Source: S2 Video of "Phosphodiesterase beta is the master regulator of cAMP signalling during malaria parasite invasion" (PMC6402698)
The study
Phosphodiesterases break down the signalling molecules cAMP and cGMP. The authors disrupt the PDEβ gene in blood-stage malaria parasites grown in human red blood cells, and test what the enzyme does in the parasite's cycle.

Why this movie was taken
It shows egress, the exit of daughter parasites (merozoites) from a mature, segmented schizont-stage infected red cell. The line is PfPDEβΔcatHA; rapamycin given at ring stage activates DiCre recombinase, which cuts out the PDEβ catalytic domain, and the schizont is filmed at the end of that same cycle. S1 Video is the mock-treated (DMSO) counterpart. Purified schizonts were imaged in a viewing chamber on a widefield microscope with a 100x oil objective. Single greyscale panel; no fluorescent marker is described, and the contrast looks like DIC (not stated for the videos). Images were taken every 5 s over 30 min, then single events were cropped and trimmed; 123 frames would be about 10 min if none were dropped. No clock or scale bar is visible in the first and last frames.

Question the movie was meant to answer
How does egress proceed in a rapamycin-treated schizont, and does it differ from a mock-treated one?

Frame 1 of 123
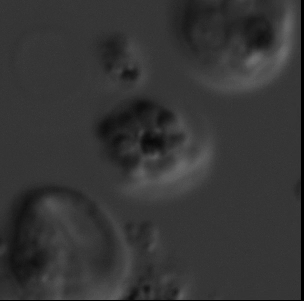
The schizont at the centre is fully segmented and still holds its merozoites. Lobed, merozoite-sized bodies are packed around a compact dark mass, almost certainly the haemozoin left from haemoglobin digestion. They sit within a smooth, shaded margin, probably the remaining host cell, though DIC-like shading exaggerates one side. The vacuole membrane is not resolved, so I cannot tell whether it has already broken.

The merozoites are normally enclosed twice, by the parasitophorous vacuole membrane and then by the red cell membrane with its spectrin skeleton. From other work, rising cGMP activates the kinase PKG, which mobilises calcium and triggers release of the protease SUB1 [PMC3649973]. The vacuole then ruptures, the host skeleton is cut and the red cell membrane opens within minutes. cAMP acts through PKA, which is needed mainly for invading the next cell [PMC6530879].

PDEβ can restrain both messengers, so its loss might hasten egress through cGMP, disturb it through cAMP, or leave it mechanically normal. This movie tests whether release itself still works. A single cell cannot settle timing, and excision is not visible here.

The two larger, rounded neighbours also look intact and probably infected, while nearby small clusters, one with a dark granule, may be remnants of earlier ruptures. A very faint, empty ring about as wide as the schizont lies beside that pigmented remnant. It is probably the ghost of a red cell that has lost its haemoglobin, perhaps the remnant's own host.

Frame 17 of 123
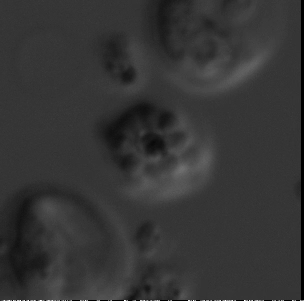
The schizont at the centre has not released any merozoites after about 80 s, and its outline is essentially unchanged, so the host cell is still holding them. The merozoites do now stand out more clearly as separate bodies arranged like petals around the haemozoin, and this pattern persists once it appears roughly midway through the interval.

In other studies, schizonts take on a similar flower-like form minutes before egress, as the vacuole swells and the host cell compartment shrinks. Loosening of the vacuole could therefore be under way here. However, the neighbours also blur or change in sharpness around the time the pattern appears, so a focus shift or slight rotation could explain it equally well. Without visible swelling or a resolved vacuole membrane, I would not call this rupture.

The upper neighbour drifts and its pigment changes position relative to its edge, most likely because the whole cell is rolling; it stays intact.

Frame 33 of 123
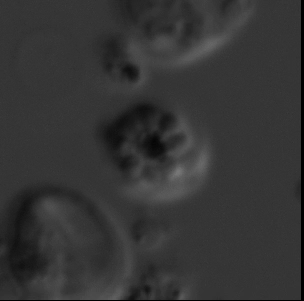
The schizont is still closed about 160 s into the movie. Its merozoites keep the same places around the haemozoin, and none leaves or changes partners. The petal arrangement has now lasted the whole interval, so it is not a momentary blur. A stable rotation or focus shift could still have revealed it, and the haemozoin and the merozoites beside it look crisper now, as do parts of the neighbours.

The merozoites' stillness is informative. In other studies, vacuole rupture shows in DIC as a sudden loss of the cell's contrast, with merozoites that become easier to see and start to move, shortly before the host membrane opens [PMC5500368]. Here contrast is kept and the merozoites stay put, while a small body beside the schizont, held in one place, turns and changes shape from one moment to the next. They are therefore probably still confined by the vacuole or by tight packing. The far margin may have drawn in slightly, but too little to call host-cell shrinkage.

The upper neighbour keeps drifting and rolling, intact. Nothing yet separates this PDEβ-disrupted schizont from a normal one awaiting egress.

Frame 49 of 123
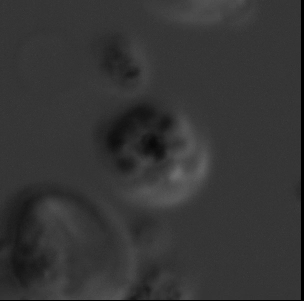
The schizont still holds all its merozoites about 240 s in, so neither the host membrane nor its skeleton has visibly given way. The merozoites keep their places around the haemozoin and the cell's outline is unchanged. The petals sharpen and then soften together with the lower neighbour and nearby remnants, which is focus drift. This weakens the idea that their earlier appearance marked a loosening vacuole, because how clearly they show depends at least partly on focal plane.

The schizont's content stays fixed while the small cluster beside it keeps turning and reshaping, so the merozoites remain confined, probably still before vacuole rupture. Whether PKG is already active cannot be read from this image: SUB1 release and early cleavage would leave no certain trace here.

The upper neighbour rolls a compact pigment mass into view, supporting its identity as an infected cell, then drifts almost out of the field without bursting. So far, loss of PDEβ has produced no visible abnormality in the waiting schizont.

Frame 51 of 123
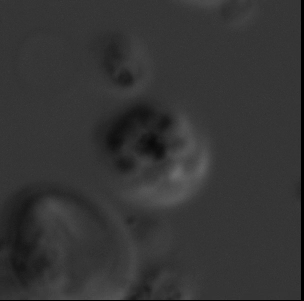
The schizont is still closed at about 250 s. In these 10 s its merozoites keep their places around the haemozoin and its outline does not move, so neither the vacuole nor the host membrane shows any sign of giving way. The haemozoin mass looks slightly broader, but its position and the surrounding merozoites are unchanged. A small change in focus or tilt explains that better than pigment freed by vacuole rupture.

The dark granule of the small remnant beside the schizont swings toward the schizont within two frames, while the remnant itself holds its place. The remnant is therefore probably resting on the glass, with its pigment tumbling passively inside a fluid compartment; nothing suggests that the motion is driven. Its mobility contrasts with the schizont's contents, which remain held together. The upper neighbour has drifted further out of view without bursting. The wait itself says nothing yet about PDEβ, because the cell's starting point relative to PKG activation is unknown.

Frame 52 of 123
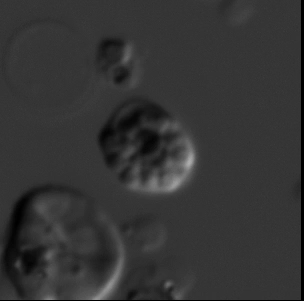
The schizont is still intact at about 255 s, and the abrupt change in its appearance is a refocus rather than a step in egress: its neighbours sharpen within the same 5 s and the whole field shifts together. The sharper plane shows many small merozoites packed around the haemozoin and reaching almost to the host cell's edge, as expected late in segmentation. The coarse petals I described earlier were therefore probably blurred groups of merozoites, and the wide shaded margin was at least partly defocus.

The schizont looks smaller and its lower edge flatter, but the lower neighbour's outline also tightens, so I would not infer host-cell shrinkage or vacuole rupture. The vacuole membrane remains unresolved, and a single sharp frame cannot show whether the merozoites have become mobile.

The lower neighbour now shows compact pigment, confirming that it is infected and still intact. Segmentation looks outwardly normal after the rapamycin treatment.

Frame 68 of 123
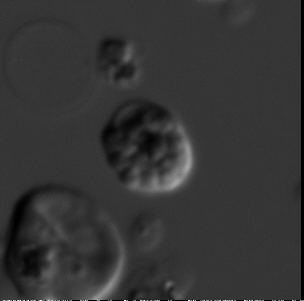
The schizont is still closed at about 335 s, and its merozoites remain confined. The focus now stays nearly steady for 80 s, which gives the test a single sharp frame could not: the merozoites around the haemozoin keep essentially the same places and never mix. The haemozoin's outline fluctuates a little without the mass leaving its position, so it gives no sign that the contents have been freed. Vacuole rupture is recognised in DIC by a sudden loss of the cell's contrast and by mobile merozoites [PMC5500368], and neither appears. The vacuole is therefore probably still intact, though tight packing could also hold merozoites still after it breaks.

The outline loses a little of its angularity on the far side, but the cell's projected area ends within about 2% of where it started. In other studies the vacuole becomes more spherical before it breaks, without swelling [PMC11731718]. The change here is too small to count as that step and may be a slight tilt. A thin crescent along one margin, possibly residual host cytoplasm outside the vacuole, persists without clear widening or loss.

The small granule nearby keeps tumbling, while the lower neighbour remains intact.

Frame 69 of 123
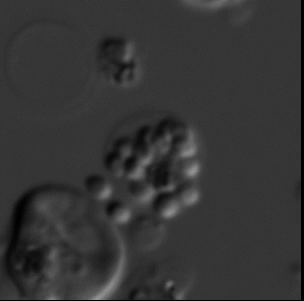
The schizont has opened, and its merozoites burst out within a single 5 s step at about 340 s. The smooth host margin is gone; about a dozen separate, rounded merozoites lie spread around the haemozoin, with two well clear on the side facing the lower neighbour. A faint arc persists on the opposite side, probably the emptied red cell membrane, so the opening may face that neighbour. In other studies, the membrane's curling and buckling after it opens drive this fast dispersal; here the rupture itself falls between frames.

Both enclosing membranes must have failed, which implies that the PKG–SUB1 pathway and host-skeleton cleavage worked. My earlier inference that the vacuole was probably intact is now doubtful: it usually breaks before the host membrane, so tight packing may have held the merozoites still.

PDEβ disruption has thus blocked neither segmentation nor explosive release in this schizont. The still-intact lower neighbour argues against a general disturbance of the preparation.

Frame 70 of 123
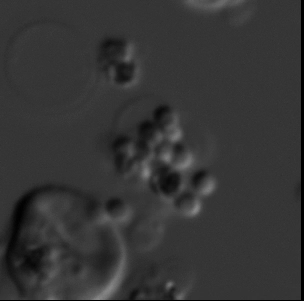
The freed merozoites are now loose enough to change places. Within 5 s those around the haemozoin regroup into a narrower, slanting cluster, and two sit clear on the side away from the lower neighbour. Such mobility, absent before rupture, confirms that both vacuole and host cell have lost their hold. The 5 s step is too long to follow individual merozoites or to separate membrane recoil from passive drift.

Most merozoites remain near the haemozoin, which is now a compact, rounded body, probably still bound in its residual body. Faint arcs on two sides of the cluster are probably the collapsing or emptied host membrane. With merozoites displaced in more than one direction, my suggestion that the opening faces the lower neighbour is weaker.

One merozoite lies against that neighbour and another blurs over its edge. Proximity alone is not attachment, and the neighbour does not deform. Whether the cluster disperses further will show how complete release is without PDEβ.

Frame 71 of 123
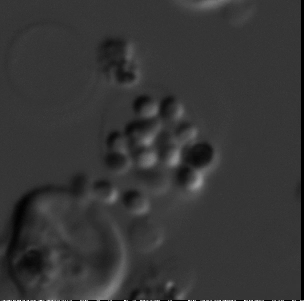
The merozoites are separating from one another as well as from the host cell. By about 350 s the slanting cluster has loosened into roughly a dozen rounded bodies with gaps between many of them, and several lie in different focal planes, so dispersal is three-dimensional. The haemozoin, still one compact body, has shifted from the cluster's lower part to its outer edge. It therefore does not anchor the merozoites, and this fits a residual body released with them and left behind by cell division.

Such spreading argues against merozoites tethered by incomplete segmentation or trapped in an unruptured vacuole, though a few in the middle still overlap. Very faint arcs now lie farther out around the group; they may be out-of-focus host membrane, but I would not read membrane movement from them.

Three merozoites lie near or against the lower neighbour, which does not deform, so there is no sign of invasion. Dispersal so far looks effective without PDEβ.

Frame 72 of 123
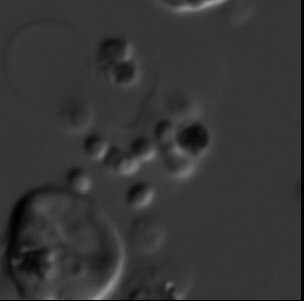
The merozoites have moved further apart, and the group that was still overlapping at its middle has broken up. By about 355 s they form a loose chain of separate bodies with wide gaps. Two blurred ones lie above or below the focal plane, so the slightly lower number I can count probably reflects spread in depth, not loss. Part of the sharpening is refocus, since the upper neighbour's edge crispens too.

The haemozoin has shifted a little but remains compact, with two or three merozoites close beside it. They may be loosely adherent to the residual body or simply overlapping it in projection.

A faint, gently curved line now lies just beyond the group, where merozoites sat 5 s ago. It is possibly a fold of emptied host membrane, though too weak to show curling.

Fewer merozoites now sit near the lower neighbour, and the neighbour's outline stays smooth, so the earlier closeness was probably incidental. This still looks like full dispersal without PDEβ; it says nothing about invasion.

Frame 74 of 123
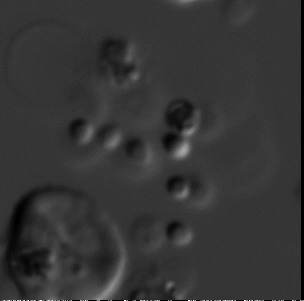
The merozoites have passed from ejection into free dispersal, each moving independently. By about 365 s, three are spaced in a row, one lies beside the haemozoin, and two sharp ones, plus a blurred one, trail away past the lower neighbour. Steps of roughly one merozoite diameter per 5 s, in different directions, are what Brownian motion would give for bodies this small, so no further push from the host membrane is needed. About six remain sharp; the others have probably left the focal plane.

The haemozoin mass drifts too and now shows a round outline with internal texture, strengthening the idea that the crystals stay enclosed in a residual body. One merozoite remains beside it, but its neighbours have left, so any adhesion is weak.

The faint curved line is gone, weakening my membrane-fold reading. A broad, pale arc beyond the haemozoin could be the emptied ghost or defocused merozoites. The merozoite near the lower neighbour has left that spot, as expected of incidental contact.

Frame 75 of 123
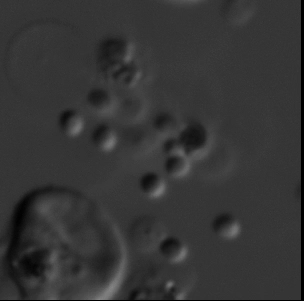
The freed merozoites keep wandering independently, in depth as well as sideways. By about 370 s roughly nine are distinguishable, more than 5 s ago, because blurred ones have appeared near the upper remnant and beside the haemozoin. This supports the idea that the "missing" merozoites had only left the focal plane. One now lies alone on the outer side, at least a merozoite diameter from any earlier position, a step Brownian motion can produce without active motility.

The haemozoin body has also drifted about its own width and blurs to a smooth dark disc, so it is tumbling or moving in depth while remaining compact. Two or three merozoites lie beside it, but some have probably just drifted in, which suggests chance overlap as readily as adhesion.

The broad pale arc has shrunk to a fainter curved shape close beyond the haemozoin. A merozoite coming back toward the focal plane would shrink in this way, so that reading gains on the emptied ghost, but neither is excluded. The lower neighbour stays intact and undeformed. Release without PDEβ still looks complete for most merozoites.

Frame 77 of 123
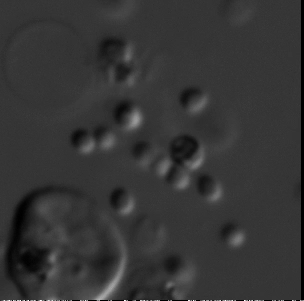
The merozoites are now a dispersed population, mixing by independent, probably Brownian, steps. By about 380 s, some 40 s after rupture, roughly eleven can be distinguished. That is close to the dozen or so seen at release, which strengthens the view that the missing ones were only out of focus. The few beside the haemozoin body change places from one frame to the next, arguing against a firm tether. One blurs at the lower neighbour's edge, then reappears in focus slightly clear of it; the neighbour does not deform, so I see no attachment.

The haemozoin briefly looks ragged where merozoites overlap it, then shows a crisp, round outline with internal texture again, supporting an enclosed residual body.

The faint curved shape stays beside the haemozoin in all these frames. It may be collapsed host membrane or a deeply defocused merozoite.

Separation looks effective without PDEβ, though drifting apart does not show that these merozoites can invade.

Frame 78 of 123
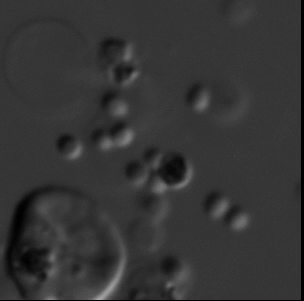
The freed merozoites keep mixing as independent bodies about 385 s in, some 45 s after rupture, and their number stays near eleven. Two now lie side by side on the outer edge of the group, while the one next to the lower neighbour has left focus or drifted away from it. This is still best explained by Brownian motion; I see no directed gliding.

The haemozoin body moves by most of its own width and stays compact, with a rounded rim around dark crystals. Three merozoites sit close on its inner side, but their arrangement differs from 5 s ago, so chance overlap or weak adhesion remains more likely than a tether.

The faint curved shape has moved away from the haemozoin and now lies beside the outermost merozoite, so it is a separate drifting body, not membrane attached to the residual body. A defocused merozoite or loose membrane would both fit.

The lower neighbour remains intact, with no sign of invasion.

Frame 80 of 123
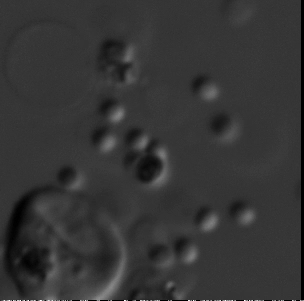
By about 395 s, some 55 s after rupture, the merozoites are still spreading independently and about twelve can be distinguished, matching the number at release. The side-by-side pair at the group's outer edge has separated, so they were not joined by leftover cytoplasm.

A merozoite comes into focus where the faint curved shape lay, and another emerges from a blurred ring beside the lower neighbour. These shapes were therefore mostly defocused merozoites, and my host-membrane reading is weaker. Even fainter arcs persist, so the emptied ghost remains unidentified.

The haemozoin body drifts back among the merozoites, losing one companion and apparently gaining one from a nearby pair. Two seem to stay close throughout, so weak adhesion remains possible.

One merozoite moves steadily to the lower neighbour's edge, then blurs there. The neighbour does not deform, and this already infected cell is a poor test of invasion. Dispersal still looks complete without PDEβ.

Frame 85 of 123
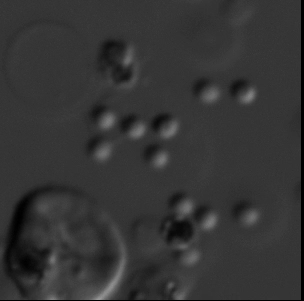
The freed merozoites no longer all behave alike. By about 420 s, some 80 s after rupture, some still wander, but several have nearly stopped. One on the outer side and two beyond the lower neighbour barely shift over the whole 25 s, while others jitter around one spot. They have probably settled on, or stuck to, the glass, so free Brownian mixing now describes only part of the population. About eleven remain in focus, one having drifted in from farther out.

The residual body with its haemozoin leaves its two close companions within 5 s, then drifts over two of its own widths into another group. This weakens the weak-adhesion idea and favours chance proximity.

A thin curved line appears around one of the slow merozoites near the upper remnant. It is sharper than the ring of a defocused merozoite, so it is probably a shred of the ruptured host membrane.

The merozoite at the lower neighbour's edge left focus or moved away within 5 s. The neighbour stays undeformed, so I still see no attachment or invasion. Separation remains effective without PDEβ, but arrest on glass tells us nothing about invasiveness.

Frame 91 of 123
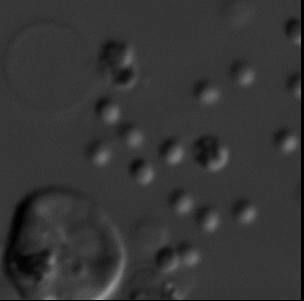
The merozoites are still settling out of the medium, and the number released was larger than I thought. By about 450 s, some 110 s after rupture, about fifteen lie in focus. Several arrived from outside the earlier group, while broad defocused rings near it faded. My figure of about a dozen was therefore probably an undercount, since merozoites above the plane were missed, though a few could come from other ruptured cells.

At least five hardly move throughout, including four beyond the lower neighbour, and one on the outer side shifts early and then holds its place. This supports settling or sticking to the glass.

The residual body leaves its companions, touches others for a frame or two and moves on, while the merozoites it passes stay put. Tethering now looks unlikely, and its rounded rim still encloses the haemozoin.

The lower neighbour remains intact and undeformed. This brood separated well without PDEβ; its ability to invade is untested.

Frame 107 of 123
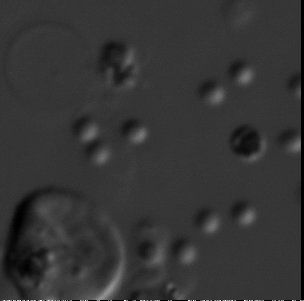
The free merozoites have mostly come to rest by about 530 s, some 190 s after rupture. At least six hold their places almost throughout, including two beyond the lower neighbour. Another drifts toward the lower neighbour early, settles beside a resting merozoite and stays. This fits sinking to the glass, with weak adhesion likely. The arrest can reverse, however: one merozoite near those two rests for about 25 s, then its spot is empty by about 490 s, so "stuck" was too strong for some. About eleven remain in view, down from fifteen; the others have probably left the focal plane or the crop.

Merozoites visit the lower neighbour repeatedly. Between about 475 and 485 s one or two pass, blurred, over its upper surface, and at about 500–505 s another moves along its edge and is gone by 510 s. None stays, and the cell does not deform, so I see no lasting attachment or invasion of this already infected cell.

Thin, empty curved outlines now lie beside the settled group near the upper remnant. They are in focus and much paler than merozoites, so they are probably pieces of host membrane. In other work the opened membrane curls, everts and breaks into a linked bunch of vesicles [PMC4233320].

The residual body blurs against one merozoite, moves on alone, then mostly wanders within its own width, still enclosing its haemozoin. Separation without PDEβ persists, with no re-clumping.

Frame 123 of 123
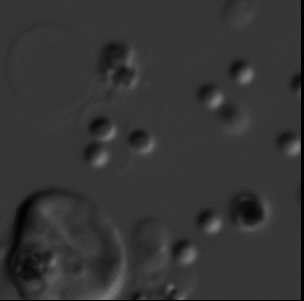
The brood ends as separate free merozoites, some 270 s after rupture (about 610 s). Five hold nearly fixed places, fitting rest on the glass, while three near the upper remnant still jitter, touching and parting within seconds. Those contacts are reversible, so I see no lasting adhesion. A blurred merozoite wanders in above the plane.

The residual body crosses to the resting pair beyond the lower neighbour, reaches one member, then the other, and stays there for about 40 s, its steps falling to about a third of their earlier size. Its haemozoin texture keeps changing, so it is probably tumbling or shifting focus. The second merozoite is no longer visible, hidden or displaced; my dismissal of adhesion was therefore a little too firm, though chance overlap and settling remain possible.

A thin, empty arc stays beside the jittering three throughout, probably a settled fragment of the host membrane. Separate merozoites, one pigment body and membrane fragments are the footprint that rupture normally leaves in such chambers [PMC1885441].

The lower neighbour stays closed and undeformed, with no sign of invasion. In this cell, segmentation, rupture and dispersal all proceeded after PDEβ disruption. A subtle timing change would need many cells; any defect in invasion remains untested.

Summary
The mature schizont packed its merozoites around haemozoin inside two membranes, the parasitophorous vacuole and the host red cell. In other work, cGMP-activated PKG releases SUB1 [PMC3649973], and proteolysis then opens both. Here the schizont stayed closed from 0 to about 335 s, its merozoites fixed in place. Early apparent changes in arrangement and outline were largely explained by focus, as the sharp view at 255 s showed; from then until opening its projected area changed little. The host cell opened between 335 and 340 s, and separate merozoites spread out within that one 5 s step. By 350–355 s the cluster had broken into individual bodies spread in depth. They then wandered independently, probably by Brownian motion, while the haemozoin drifted away as one rounded residual body. About a dozen merozoites were visible at release and about fifteen at 450 s, though some may have come from other cells. From about 420 s many settled, some reversibly, probably on the glass, and thin empty outlines beside them were probably pieces of host membrane. At 610 s the merozoites were still separate, and the lower infected neighbour was still intact although merozoites had passed over and along it.

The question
The movie answers the first half clearly for one cell: after PDEβ disruption this schizont ruptured abruptly and its merozoites separated well. Frames 68 and 69 bracket rupture, frames 70–72 show the cluster breaking up, and frames 78–123 show lasting separation. Segmentation also looked normal in frame 52.

For the second half, the mock-treated movie (S1) ends in the same way, with separate merozoites and a compact pigment body. Its course differs in detail. If it was also filmed every 5 s, its merozoites rearranged inside the cell for about 35 s before the first one left (frames 143–150), and the cell then emptied over about 25–30 s. The treated cell showed no such prelude and opened in one step. With one cell of each kind, and a dropped frame possible, this may be ordinary variation; it does not establish an effect of PDEβ. Neither movie shows a gross egress defect. Excision is not visible in this cell, vacuole rupture and membrane curling were not resolved, and invasion was not tested, since no clearly uninfected red cell was followed.

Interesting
1. The merozoites stayed still until the last frame before opening. In two reporter studies the vacuole breaks about 6–7 minutes before release [PMC11731718, PMC13183284], and in DIC the break shows as lost contrast and mobile merozoites [PMC5500368]. Neither sign was seen here. The vacuole may have broken only seconds before the host cell, or tight packing may have hidden an earlier break. The stillness is fairly certain; its cause is not. A fluorescent vacuole-membrane marker with faster imaging, in many treated and mock-treated cells, would separate these and test whether the mock cell's longer prelude is typical.

2. The haemozoin left as a compact, rimmed body and drifted past merozoites, with one late contact of about 40 s. The crystals are probably still enclosed by a membrane, of the residual body or the digestive vacuole, and a lasting tether is unlikely. Digestive vacuoles with haemozoin are a known product of rupture [PMC1885441]. A membrane dye or electron microscopy after egress would test this.

3. Some merozoites arrested within about 80 s of release, and at least one later left its place. This suggests settling with weak adhesion, though loss of adhesion or motility competence cannot be excluded. The arrest is fairly certain, its meaning a guess. Comparing treated and mock-treated merozoites on passivated glass, with and without an actin inhibitor, and offering them fresh red cells, would help.

